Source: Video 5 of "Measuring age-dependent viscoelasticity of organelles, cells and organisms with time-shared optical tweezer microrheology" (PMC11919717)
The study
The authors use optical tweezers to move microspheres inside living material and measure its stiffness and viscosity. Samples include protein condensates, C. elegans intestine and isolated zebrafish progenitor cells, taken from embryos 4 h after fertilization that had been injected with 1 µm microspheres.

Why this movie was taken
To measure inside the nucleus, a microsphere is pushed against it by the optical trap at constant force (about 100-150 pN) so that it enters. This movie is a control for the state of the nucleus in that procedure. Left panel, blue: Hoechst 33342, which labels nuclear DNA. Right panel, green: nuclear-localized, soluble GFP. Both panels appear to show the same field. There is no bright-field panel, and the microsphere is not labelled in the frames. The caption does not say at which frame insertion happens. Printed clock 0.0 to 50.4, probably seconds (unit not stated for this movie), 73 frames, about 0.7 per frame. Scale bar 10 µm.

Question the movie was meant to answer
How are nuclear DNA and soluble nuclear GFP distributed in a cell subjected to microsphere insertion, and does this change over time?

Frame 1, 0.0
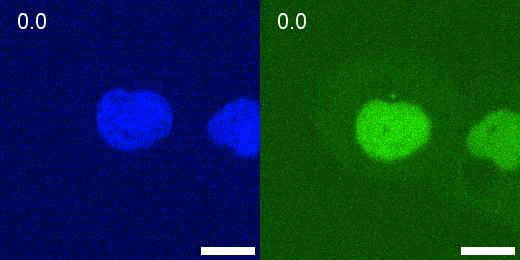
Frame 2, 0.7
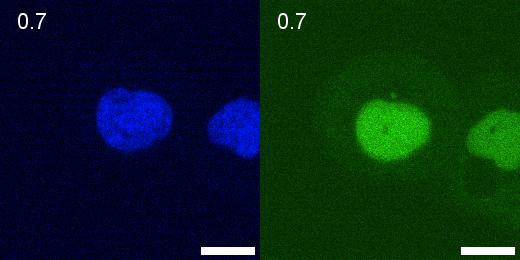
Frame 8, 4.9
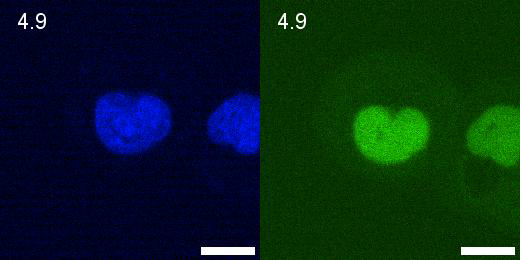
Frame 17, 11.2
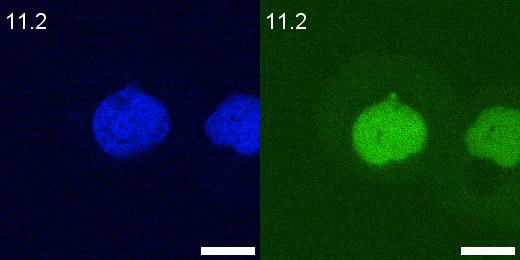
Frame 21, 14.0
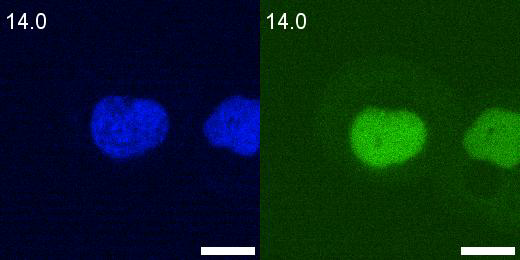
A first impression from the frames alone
The envelope may yield to a bead pushing inward but hold one pushing outward. Frames: after the first inward fold, the spot sits at the tip of an outward tent on the far border in frames 11-13. In frames 14-17 it sits at the tip of an outward nipple on the near border, and GFP stays enclosed. Inference: if the bead slipped in during the first push, the same envelope then resisted it from inside at two sites, for about 1.4 and 2.1 clock units. Established: lamina and attached chromatin line only the inner face, so inward and outward loads meet different structures. A direction-dependent breach strength would be a notable envelope property. Alternatives: lower force during the outward pulls, too short a dwell, or a bead wrapped in membrane.

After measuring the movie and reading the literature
Outward tents real; one-way envelope strength not shown
In one cell, a laser-held bead stretches the nuclear border outward on the far side and then on the near side without visible leakage, but the holds are about as short as the first inward hold and the forces are unknown, so it is not shown that the envelope resists outward pushes better than inward ones.

The force record, a matched-force test in both directions and a membrane marker are all missing, so one-way envelope strength cannot be tested here. One check that could be run went against the premise: the authors' 'before insertion' picture (Supplementary Fig. 25b) matches frame 29, after the tents, and '3s after' matches frame 33.

What is seen is real. In this one cell, in frames 11-13, the border opposite the entry side stands 6.4-7.7 px (1.2-1.5 µm) beyond its flanks with the bead's spot at the tip; other measured frames give at most 0.9 px. In frames 14-17 the spot is at the top, joined to the nucleus by a neck containing GFP and DNA that was absent in frames 2-7. Cytoplasmic GFP shows no step, though no leak exists as a positive control.

The near nipple probably reflects the trap. The spot returns to its starting coordinate within fit scatter, and Extended Data Fig. 7b,c shows the trap snapping back when the clamp is switched off; in 7c the force then reads about -20 pN, perhaps clipped, against about 120 pN during the push. That is another cell, so the force here is inferred.

The far tent is probably an overshoot. The bead reaches or passes the far border and returns inside in both other insertion movies, so the far wall holds in 3 of 3: Video 3 at frame 2216, Video 4 at frame 15, where the Hoechst edge is not displaced. Extended Data Fig. 7c plots a comparable plateau of 2-3 s. The near nipple occurs in 1 of 3.

These holds do not show asymmetry. Outward holds last three and four frames; the first inward hold lasts three. Inward pushes in Fig. 7d hold for a few to tens of seconds and many never succeed.

Whether the bead was inside is also open. After frame 17 the border recoils 2.7 µm, the spot lies on the border, and a second inward fold forms before the bead is plainly inside. It may have escaped outward, which would contradict the claim, stayed attached to membrane, or never entered. Its distance from the border does not decide.

The nearest paper opened is the source itself. Outward point loads making lemons and tethers are known in fission yeast (PMC1993828). What remains is an undescribed picture of two outward tents in one nucleus; cause and direction dependence are untested.

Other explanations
1. Bead sheathed in or tethered to membrane, or never topologically inside in frames 11-17 (about 30%). For: authors' 'before' is frame 29; second inward fold with the bead at its tip; Video 4 frame 21 entry border dents again with the bead inside. Against: no closed Lap2β ring seen around the bead in Video 4; but a sheath is below resolution. The GFP neck fits an inside bead or an adhering outside one.
2. Bead inside, then escaped outward at frames 17-18 and re-entered at 29-31 (a variant within the 60% account; roughly half of it). For: 2.7 µm recoil, spot on the border in 18-28, second fold, frame 29 label. If true, the envelope yielded outward and the claim is contradicted in 1 of 1 near-side loads. Against: spot 1-3 px inside the half-level edge is ambiguous.
3. True direction-dependent breach strength (about 4%). For: far wall held in 3 of 3 movies. Against: each hold is at most a few seconds, force unrecorded, no matched test, possible outward escape above.
4. Imaging artefact (under 3%): both channels show the tents; the neighbour moves about 1 px from frame 10 to 17.

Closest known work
PMC11919717 (opened; source, nearest): same assay; Extended Data Fig. 7c plots the arrest after entry at constant force. Left as new: only the picture of a far tent then a near nipple in one cell, undescribed in the passages read.
PMC1993828 (opened, passages): fission yeast; an intranuclear microtubule bundle makes lemons and tethers. Same: outward point load gives a tent. Differs: slow growth, yeast, no bead.
PMC4490570 (opened, passages): tension and compression on isolated fission yeast nuclei by an attached bead. Same: both load signs. Differs: bead outside, a few pN, no breach.
Searches gave no title or opening comparing breach in both directions at matched force; open papers only.

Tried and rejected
GFP shell on the outer side of the bead: spot is brighter (amplitude 80-89 against 51-74) and wider, which fits a coat or overlap with the neck; unresolved. Leak around tents: none, without a positive control. Inside or outside from spot-to-border distance in frames 18-28: ambiguous. Top-protrusion number as proof of the nipple: not specific, so replaced by the neck profile. Automatic spot picks in frames 8-10, 12 and 23 were noise and not used; Video 4 picks from frame 22 on are an endogenous Lap2β spot (bead outside the search window) and not used. Figure 25b coordinates were read by eye. Videos 1, 2, 6 and 7 not opened: captions show no insertion push.

